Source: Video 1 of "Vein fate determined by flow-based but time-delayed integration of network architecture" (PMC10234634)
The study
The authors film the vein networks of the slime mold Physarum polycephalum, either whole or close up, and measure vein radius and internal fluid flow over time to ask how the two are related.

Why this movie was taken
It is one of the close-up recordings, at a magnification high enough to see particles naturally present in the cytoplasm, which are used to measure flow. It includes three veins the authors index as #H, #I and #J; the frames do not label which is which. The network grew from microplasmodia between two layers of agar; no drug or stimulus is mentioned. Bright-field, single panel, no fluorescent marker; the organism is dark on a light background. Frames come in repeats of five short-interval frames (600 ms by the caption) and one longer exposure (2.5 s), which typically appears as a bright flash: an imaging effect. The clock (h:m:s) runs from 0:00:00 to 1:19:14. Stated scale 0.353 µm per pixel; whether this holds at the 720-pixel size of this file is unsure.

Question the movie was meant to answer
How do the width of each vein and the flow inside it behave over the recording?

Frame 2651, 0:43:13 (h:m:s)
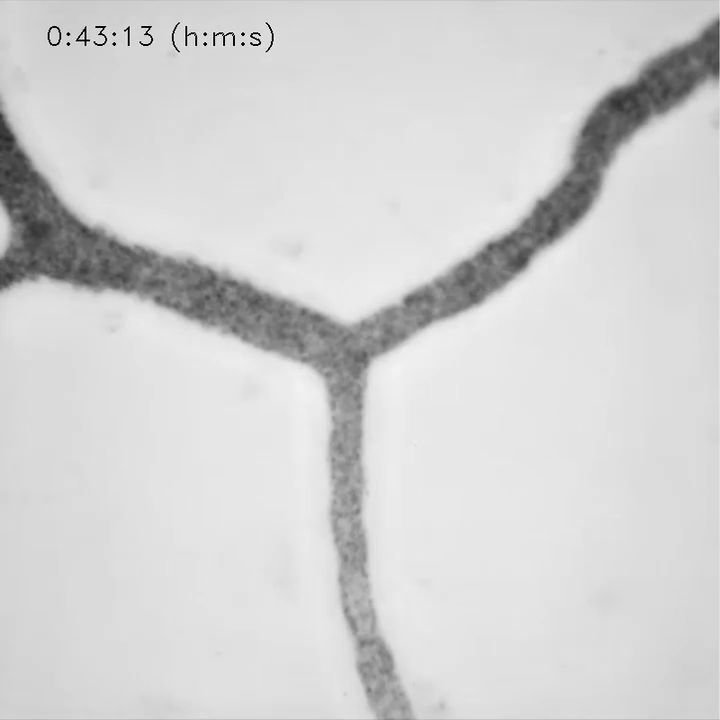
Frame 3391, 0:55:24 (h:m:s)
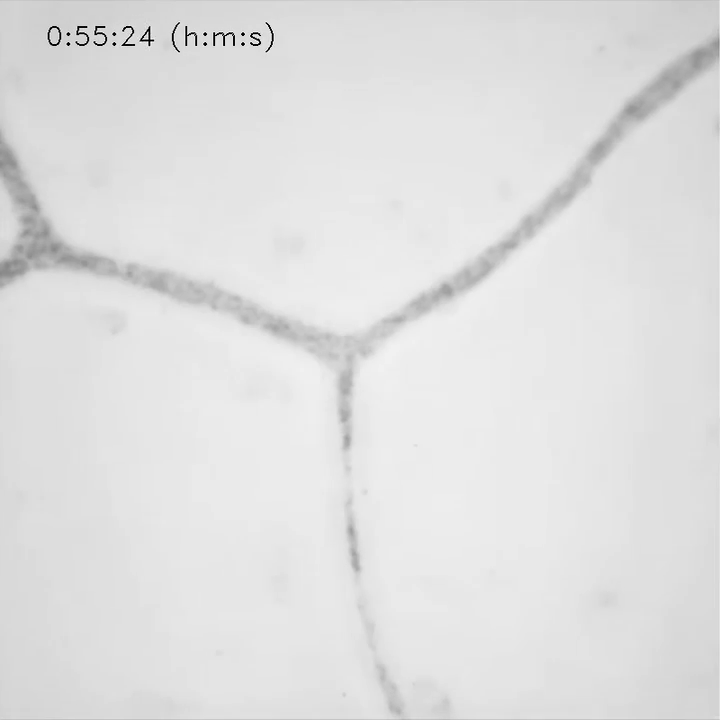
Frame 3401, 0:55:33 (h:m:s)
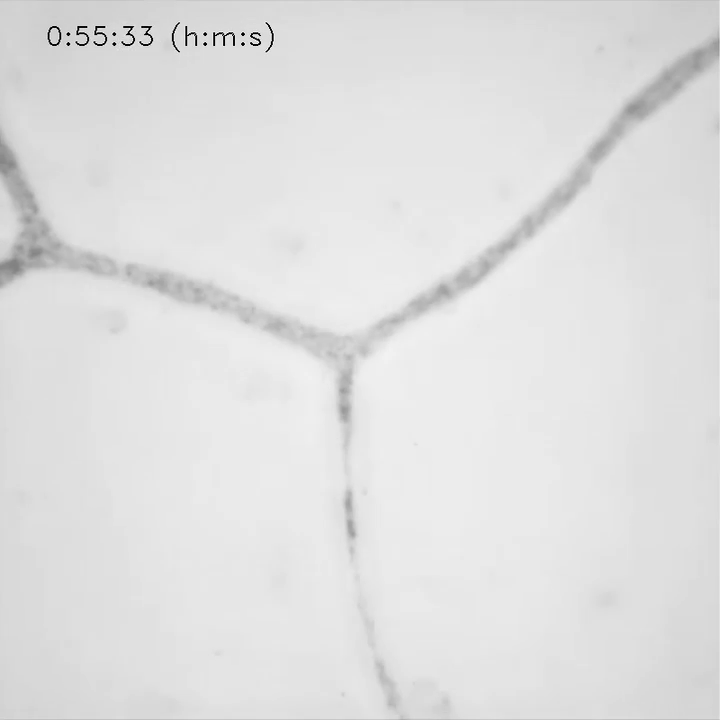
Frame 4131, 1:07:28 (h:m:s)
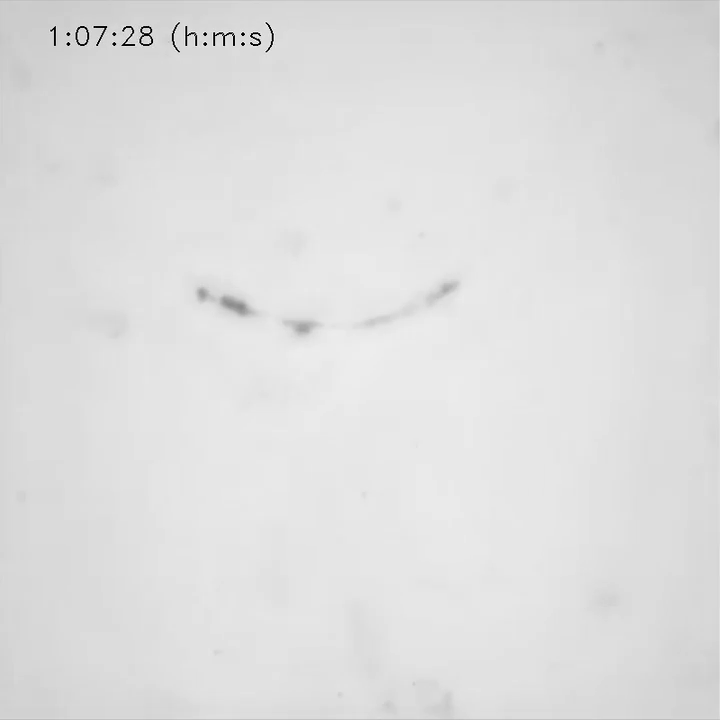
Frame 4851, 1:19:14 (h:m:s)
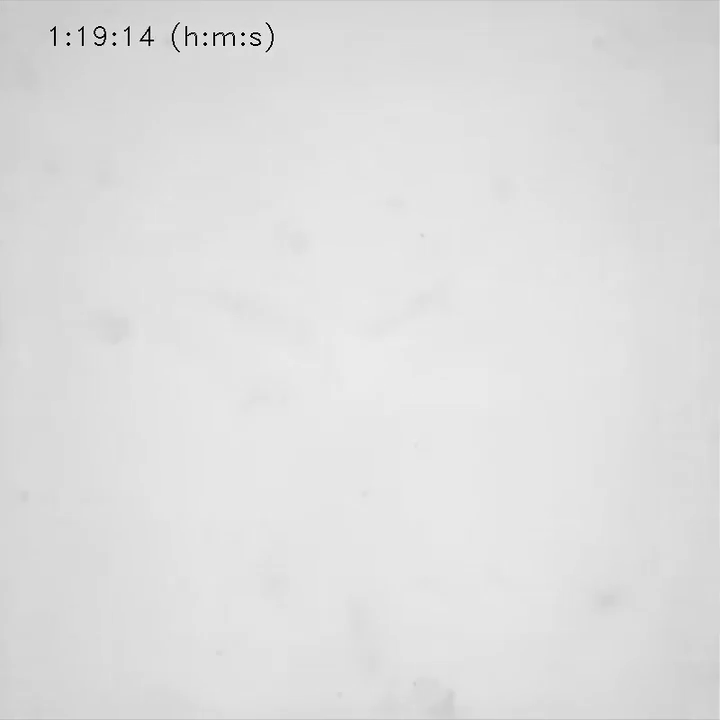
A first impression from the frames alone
The stranded fragment disperses abruptly after several minutes of orderly contraction. Seen: at 1:07:28 and 1:07:54 the isolated fragment shortens and gathers its cytoplasm, and at 1:10:06 the knob is compact and very dark. By 1:12:27 only a faint smear remains in the same place; earlier notes place the change between about 1:11:18 and 1:11:53, with clouds wider than the bodies. Established: Physarum usually reseals cut pieces, and small plasmodial pieces can survive. Inference: the membrane ruptures, perhaps because the fragment is below a viable size, over-contracts, or dies actively. Terminal lysis of an abandoned piece means some cytoplasm is lost rather than recycled during pruning, which the study's radius and flow framing does not cover.

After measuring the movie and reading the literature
A stranded slime-mold vein fragment suddenly falls apart
In one recording, a tiny piece of slime-mold vein that had been pinched off from its body drew itself together for about five minutes and then faded and fell apart within about a minute, apparently leaving a faint stain.

A Physarum vein that is being abandoned normally empties back into the body. In this movie one remnant did not appear to. What could not be shown comes first: no dye reports membrane failure, the light budget was too noisy to find the lost material as a dilute cloud, and the only other stranded piece I found, in Video 3, did not break up. So this is one remnant in one specimen, 1 of 2 stranded pieces seen.

The right arm of the junction broke between frames 3898 and 3952 and the left arm by 4024. The middle was apparently cut off on both sides while its neighbours withdrew out of view. For about five clock minutes the remnant behaved like contractile cytoplasm. It gathered into two knobs and a streak, and the knob pair shortened from 91 to 60 px with total darkness unchanged.

The end was fast. Over roughly 100 seconds the largest knob broadened and paled, its peak falling from 130 to 95 grey levels with no loss in total. Then all three bodies collapsed: the streak between frames 4357 and 4384, the large knob between 4366 and 4393, the small knob by 4393. The left edge reversed, moving outward along the old track, and a lens-shaped cloud with clumps faded within about a minute. Stationary specks kept their contrast, so there was no focus jump. Faint stains are visible at the end where the bodies had been, but my box measurement confirmed only the one left by the lower stump.

The first reader's observation is confirmed, with one correction: the knob was already paling before it collapsed. Lysis is the best reading, at about 70%. Spread as an invisible living sheet, drainage through an unseen thread and local loss of focus remain possible. The cause (size, over-contraction, active death or a shared trigger) is untested.

About nine minutes earlier the lower stump broke up from its tip in a similar way, but its base leaves the field, so it is not counted as isolated. In Video 3 stranded beads persist about 20 minutes, at coarse resolution and on an open plate rather than between agar layers; whether they are living is unknown. The other four movies opened show no severed piece.

The paper's plots for these veins stop at 20-25 min, before severing, and the passages I read do not discuss a remnant's fate. No published report turned up in a limited open search. The piece is tiny beside the network, so the paper's conclusions are not threatened. The modest interest is that pruning may sometimes end in breakdown rather than recovery.

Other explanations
Living spread into a sheet too thin to see, 12%. For: outward extension along the track, prior broadening, and a light budget too noisy to exclude it. Against: rapid fading in place; nothing is seen to re-form up to about 1:25.

Draining along an unseen thread, 8%. For: a debris spot moves left along the track, x=224 to 211, and a thread may be too thin to see. Against: both neighbours left the field about 5 min earlier, and the bodies fade in place.

Moving out of focus or into the agar intact, 5%. Against: specks unchanged, the bodies go at different moments, internal clumps appear. Specks control for a focus jump, but not for a local movement of the fragment itself.

Imaging or encoding artefact, 2% or less; compression does hide faint detail. (Remaining 3%: other.)

Separate question, the trigger: a shared external cause such as agar movement or a chemical change, about 15%. For: separate-looking bodies fail within about 30 s. Against: the lower stump failed about 9 min earlier while the upper vein carried on.

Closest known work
Nearest opened: PMC10234634 (keyword passages and figures), the same movie and vanishing veins. Same: shrinkage and disappearance of these veins. Different: plots end before severing. What is left as new is only the fate of one stranded remnant after severing.

PMC5679387 (opened by keyword): Physarum leaves sheath material as a slime track. Same: residue on an old track. Different: no fragment, no break-up.

PMC7810851 (opened by keyword): network dynamics; severing discussed as loss of connected sections. Different: no account in the passages read of stranded cytoplasm breaking up.

Search summaries only, not opened: PMC4057197 and PMC6688797 (contracting Physarum droplets and microplasmodia; lysis not mentioned); PMC9786993 (migrasomes that can rupture or leak, in animal cells; a loose analogy).

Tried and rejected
Wide-area optical-density budget: inconclusive; blank regions drift by up to about 25 and the wide region by more than 100 OD-px.

Ghost contrast in fixed boxes: only the bottom ghost is darker (-2.4). The upper two are not darker than blank by this measure, though visible in the image; I think the boxes were misplaced and clipped by flattening, but this was not rerun.

Component counting in Video 3: dominated by background specks; crops were inspected by eye instead.

One 'speck' box (425,490) overlapped the streak and was dropped as a control.

Rupture-point search: not possible at every 9th frame. Eight of ten literature searches used; none found a report of stranded Physarum vein pieces lysing. Older and non-open literature was not reachable.

